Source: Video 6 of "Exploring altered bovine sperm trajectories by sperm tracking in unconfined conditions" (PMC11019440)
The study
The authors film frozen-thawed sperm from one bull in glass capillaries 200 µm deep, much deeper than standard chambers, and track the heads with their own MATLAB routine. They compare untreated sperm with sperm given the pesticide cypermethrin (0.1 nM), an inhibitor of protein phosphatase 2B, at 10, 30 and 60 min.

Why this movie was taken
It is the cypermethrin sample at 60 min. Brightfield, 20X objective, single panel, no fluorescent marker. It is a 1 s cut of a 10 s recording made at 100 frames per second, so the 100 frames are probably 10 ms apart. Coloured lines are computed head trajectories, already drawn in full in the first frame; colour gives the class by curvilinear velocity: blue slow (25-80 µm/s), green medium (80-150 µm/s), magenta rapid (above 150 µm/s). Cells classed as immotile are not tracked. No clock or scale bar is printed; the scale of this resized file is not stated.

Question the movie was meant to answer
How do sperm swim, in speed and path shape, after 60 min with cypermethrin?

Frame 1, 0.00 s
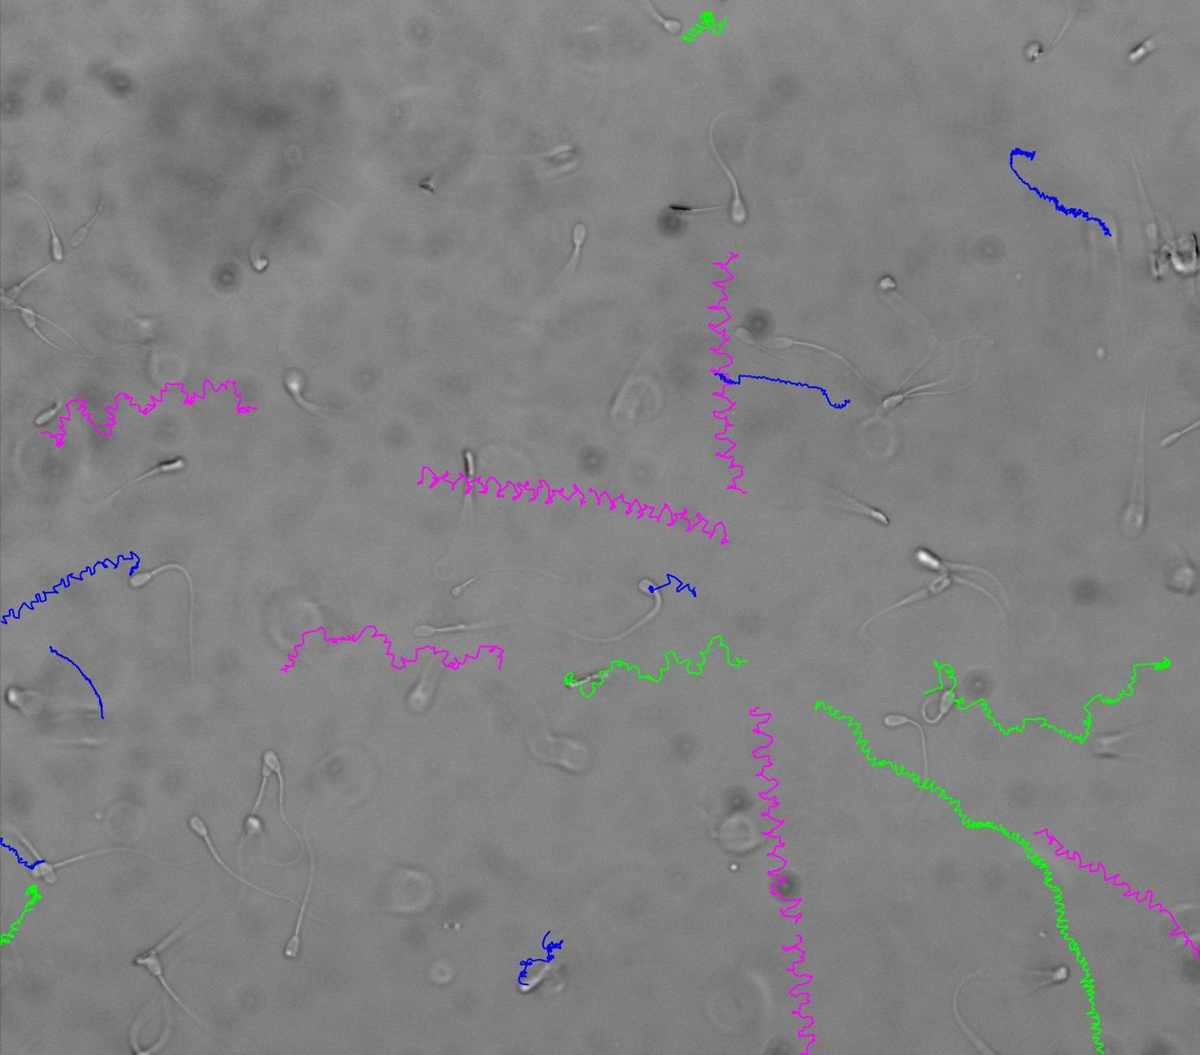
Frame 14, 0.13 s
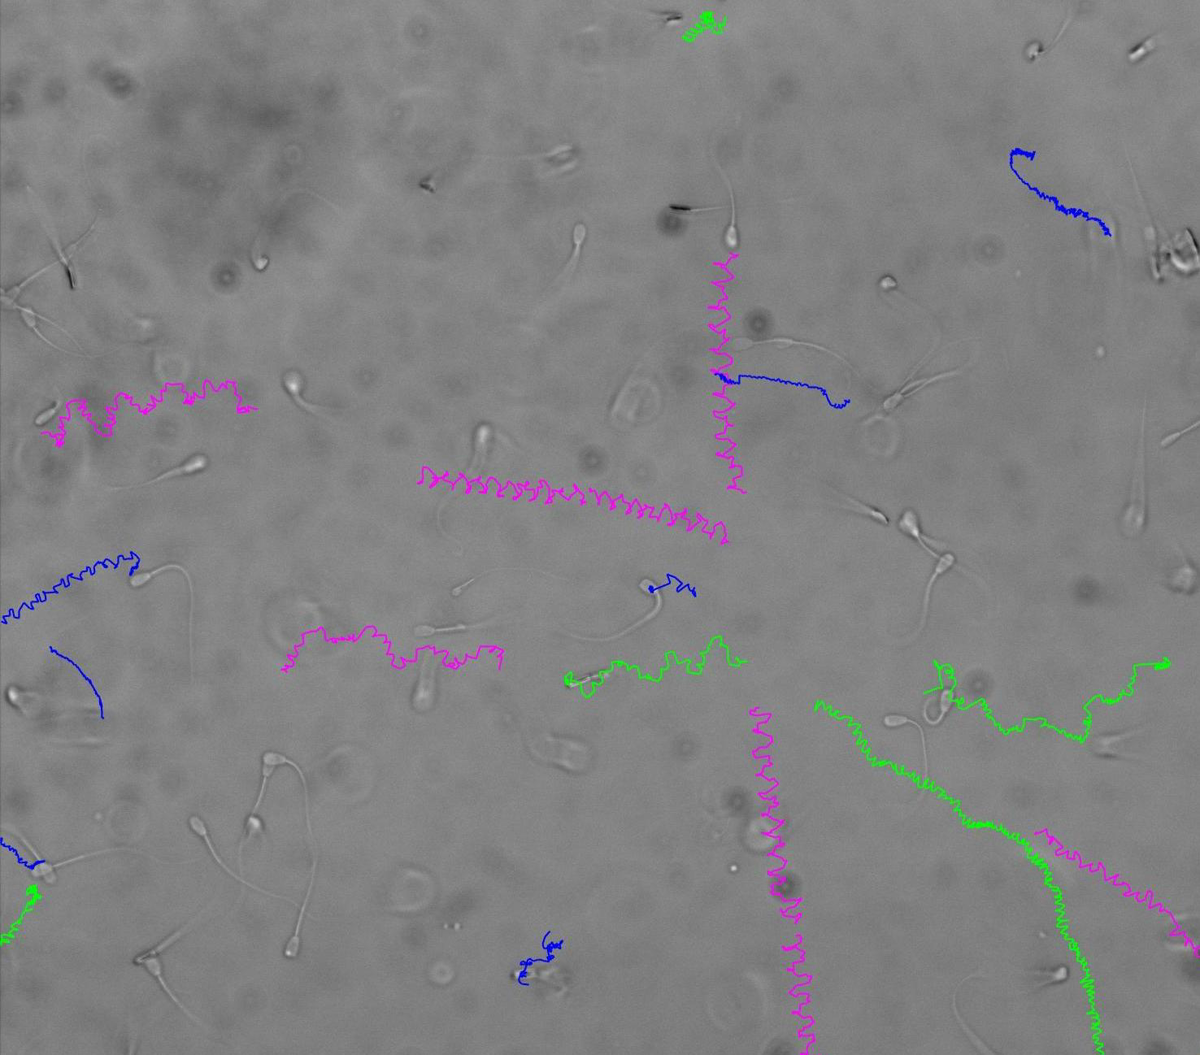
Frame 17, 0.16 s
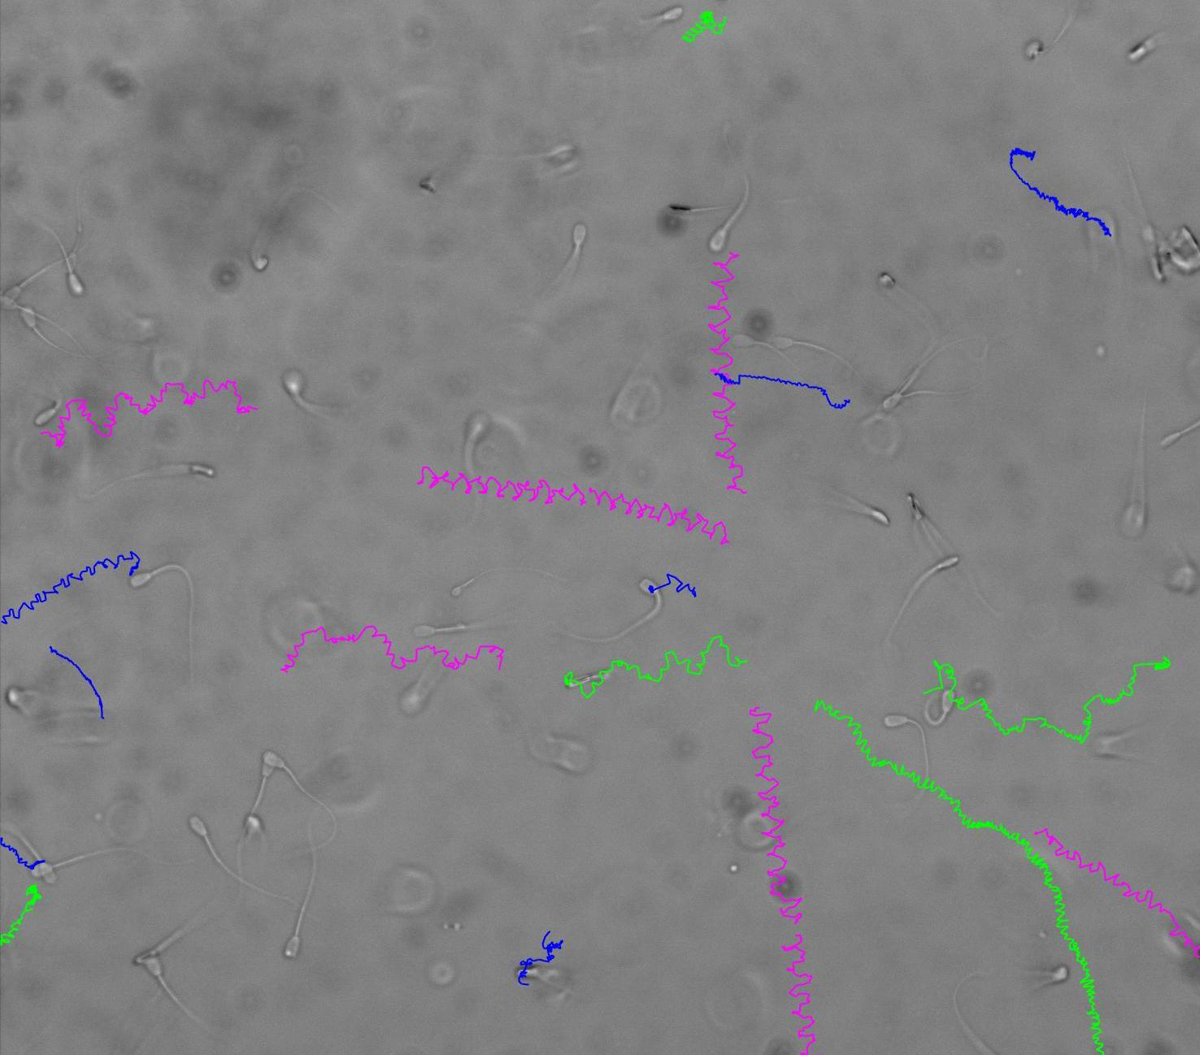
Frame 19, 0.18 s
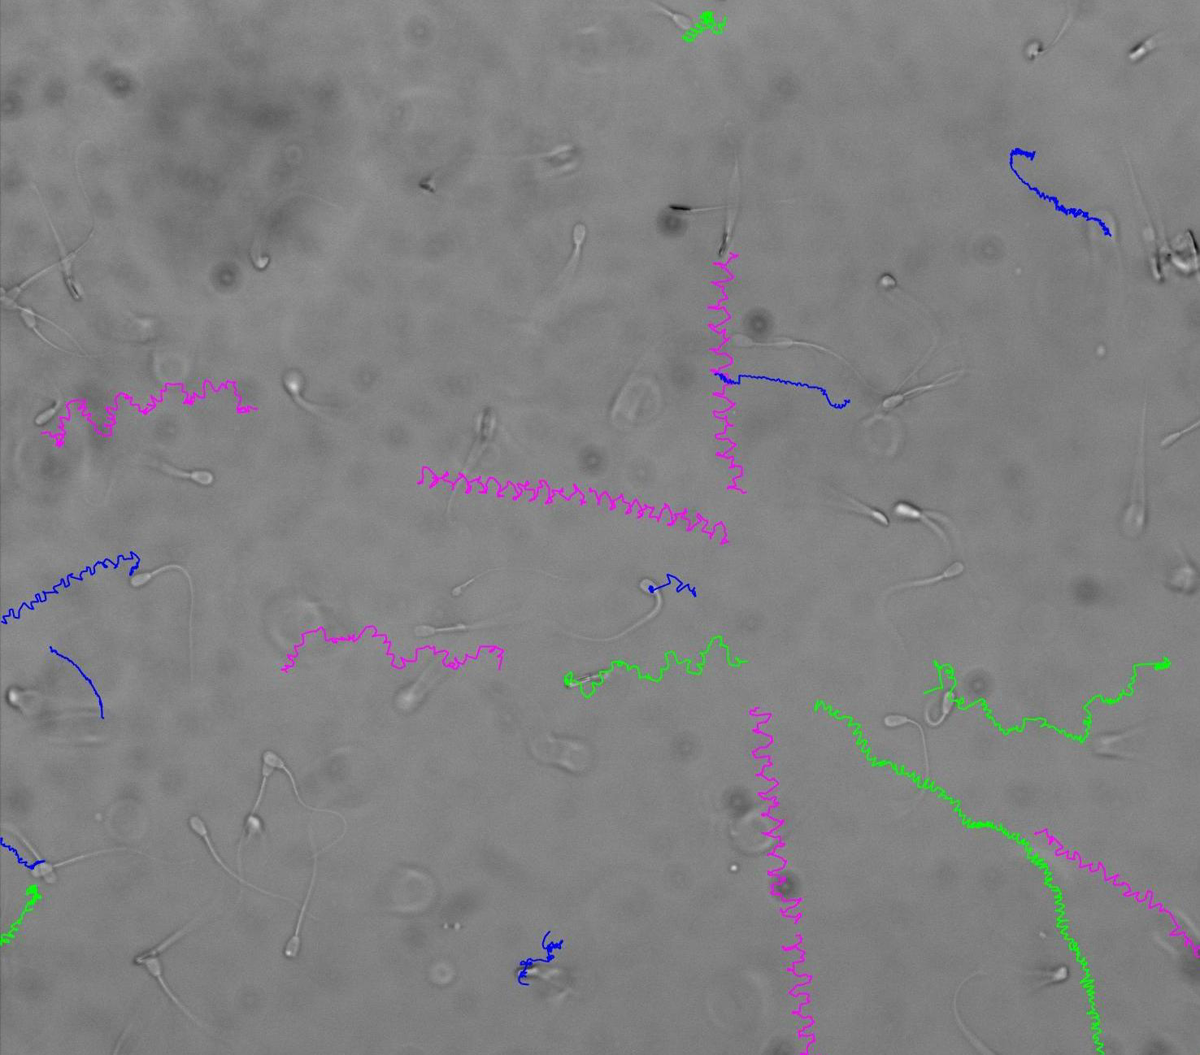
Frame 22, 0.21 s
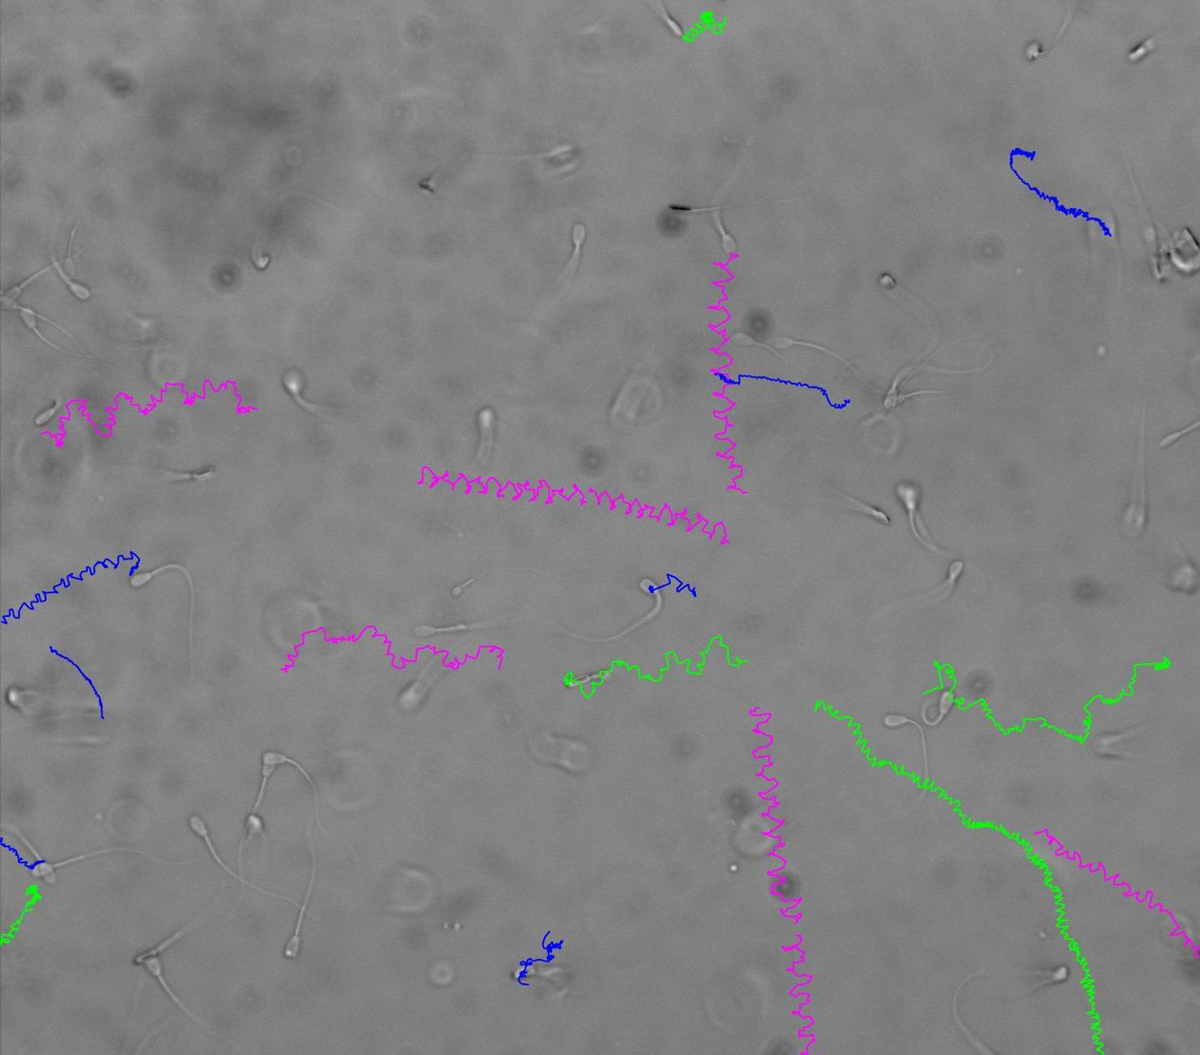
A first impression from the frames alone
Head swing may be a roll-shifted view of a faster flagellar beat: 8 and 32 per second are 20 minus and plus 12. Seen: the vertical-track and mid-left heads lean to the same side about every 120 ms (near 8 per second), while edge-on views come about 25 times per second (about 12 rolls if rolling is complete). Earlier notes also give the mid-left head a weaker wobble near 32 per second. Inference: a beat near 20 per second on a cell rolling at 12 would project to 8 and 32 per second, which are the two rates measured. Tails of the stationary group, which do not roll along, beat at about 16 to 20 per second, close to the inferred value. If so, swing frequency and curvilinear velocity from 2D tracks mix beat and roll, and a drug that changed only rolling would look like a change of beat. The background does not consider this.

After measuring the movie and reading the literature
Rolling slows the visible swing of sperm heads
In 18 of 22 measurable bull sperm, a fast and a slow side-to-side head swing differ by the rate at which the head flashes edge-on, as expected if the slow swing (5 to 15 per second) is the tail beat rate minus the roll rate; the beat itself was inferred, not seen directly.

The decisive test is missing: tail bending at the beat rate, in the head's own frame, was sought but not shown. What follows is a frequency relation that is seen and a mechanism that is inferred.

A swimming bull sperm beats its tail and spins about its long axis, showing its flat head alternately face-on and edge-on. The first reader proposed that the slow head swing is the beat after mixing with this roll.

The rates are there. The vertical-track head swings at 8.3 Hz and flashes at 24.7 Hz; the mid-left head swings at 7.4 Hz, flashes at 25.0 Hz and has a weak second swing at 32.3 Hz. In mid-left the second peak is the sum (32.4), not an overtone (29.6). The vertical cell cannot separate the two and failed the later quality filter. A synthetic head with pure swing and flash did not produce the upper peak.

Across cells, the upper peak equals swing plus flash in 18 of 22 distinct usable cells in four movies, against 5.4 by shuffling; where a third harmonic can be told apart, the sum fits 13 of 17 and that harmonic none. The 22 were chosen partly for a clear upper peak, but 54 cells not chosen that way also show excess power there. Among the 18, faster rollers swing more slowly (r = -0.69). Surge along the path lies at the inferred beat in 15 of 22, but in only 9 of the 16 most discriminating cells, with 4 at the flash rate. Head-to-tail bend follows half the flash rate in 13 of 22, as a fixed bend in a fully turning cell would.

Against: four cells miss the sum, three by more than 6 Hz; Video 1 gave no usable cell; the vertical cell surges mainly at 8.4 Hz; stuck tails are mixed.

One correction: a planar beat would give equal peaks, but the upper is 0.22 to 0.63 of the lower in 12 cells. The motion looks elliptical, so the slow swing is probably a real wobble in the lab rather than only a projection.

Any drug effect is untested. The paper does not compare conditions statistically, the pattern occurs in control clips, and Videos 2 and 5, labelled control and drug, are identical.

The source mentions only 'rim-on' heads (Figure 1); Figures 2-5 were known from captions only. Nearest is mouse rolling halving an apparent beat rate; simulated precession and bovine 3D spin and beat are also known. What is left is the beat-minus-roll pair in bull sperm: a new case of a known kind.

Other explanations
1. Harmonics of one 8 Hz rhythm (flash = 3x, upper = 4x). For: the vertical cell fits about equally well; several cells near 2:1 cannot separate sum from third harmonic. Against: mid-left 32.3 vs 29.6 Hz; 0/17 and 1/17 distinguishable cells fit the third and fourth harmonic. About 5%.

2. Measurement artefact: flashing modulates the fitted angle. For: all from the same image; the vertical cell has difference-frequency power (12.5x floor, near its second harmonic), cell 35 in Video 3 9.5x, cell 59 in Video 4 5.8x and cell 20 in Video 2 240x (a near 2:1 cell, where the difference frequency is close to the swing itself). Against: mid-left has the sum at 18.6x and the difference at 1.5x; the synthetic control gives neither; the mid-left tail shows it too. About 5%.

3. The swing is the true beat and rolling is separate. For: the vertical cell's surge is mainly 8.4 Hz. Against: swing falls as roll rises; surge in 15/22 is at the midpoint. Stuck tails are mixed. About 4%.

4. A steady precession modulated at twice the roll by the flat head's drag. Gives the same two head peaks; only the surge separates it from an elliptical beat, and imperfectly (9/16). About 6%.

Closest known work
Nearest: PMC4354980 (passages opened). Mouse head flashes agree with beat frequency, and roll-induced phase reversal made the apparent lab-frame waveform 3.1 Hz, half the 6.2 Hz beat. Same: rolling changes the apparent beat rate. Different: mouse, roll tied to beat. What is left as new here: bull, the beat-minus/beat-plus-roll pair in 18/22 cells, and an inferred beat:roll ratio ranging 1.5-3.3.

PMC11809349 (passages opened): simulated sperm precess like spinning tops; separates lab, comoving and body frames; warns that 2D CASA can mislead. No two-peak test on film found in the passages.

PMC6199306 (passages opened): 3D bovine head spin and tail motion in the head's frame, 24-26 Hz in example cells; passages do not relate swing rate to beat minus roll.

PMC8387022 (passages opened): bovine rolling lets an asymmetric beat swim straight; about 20 Hz in its model.

PMC8249298 (passages opened): head wiggle used as a proxy for beat frequency in sea urchin sperm.

PMC10729817 (passages opened): rotation direction in human sperm.

PMC6023239: abstract only. No paper was read in full.

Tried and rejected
Harmonic, amplitude-modulation and aliasing accounts. 'Unrolling' the head angle with the flash phase gives 19.9-20.7 Hz in the two named cells, but multiplying one 8 Hz tone by the roll would do the same, so it is not counted. The head-to-tail bend was meant to show the beat directly; it mainly shows roll, so the decisive refuter was not reached. Stuck-tail boxes have mixed spectra: two with a main peak at 16.6 or 20.4 Hz, others at 22.9, 3.8 and 9.6 Hz; the reader's 16-20 Hz is only weakly supported. Video 5 discarded as a duplicate. No control/drug comparison: one second per field, one sample per condition.

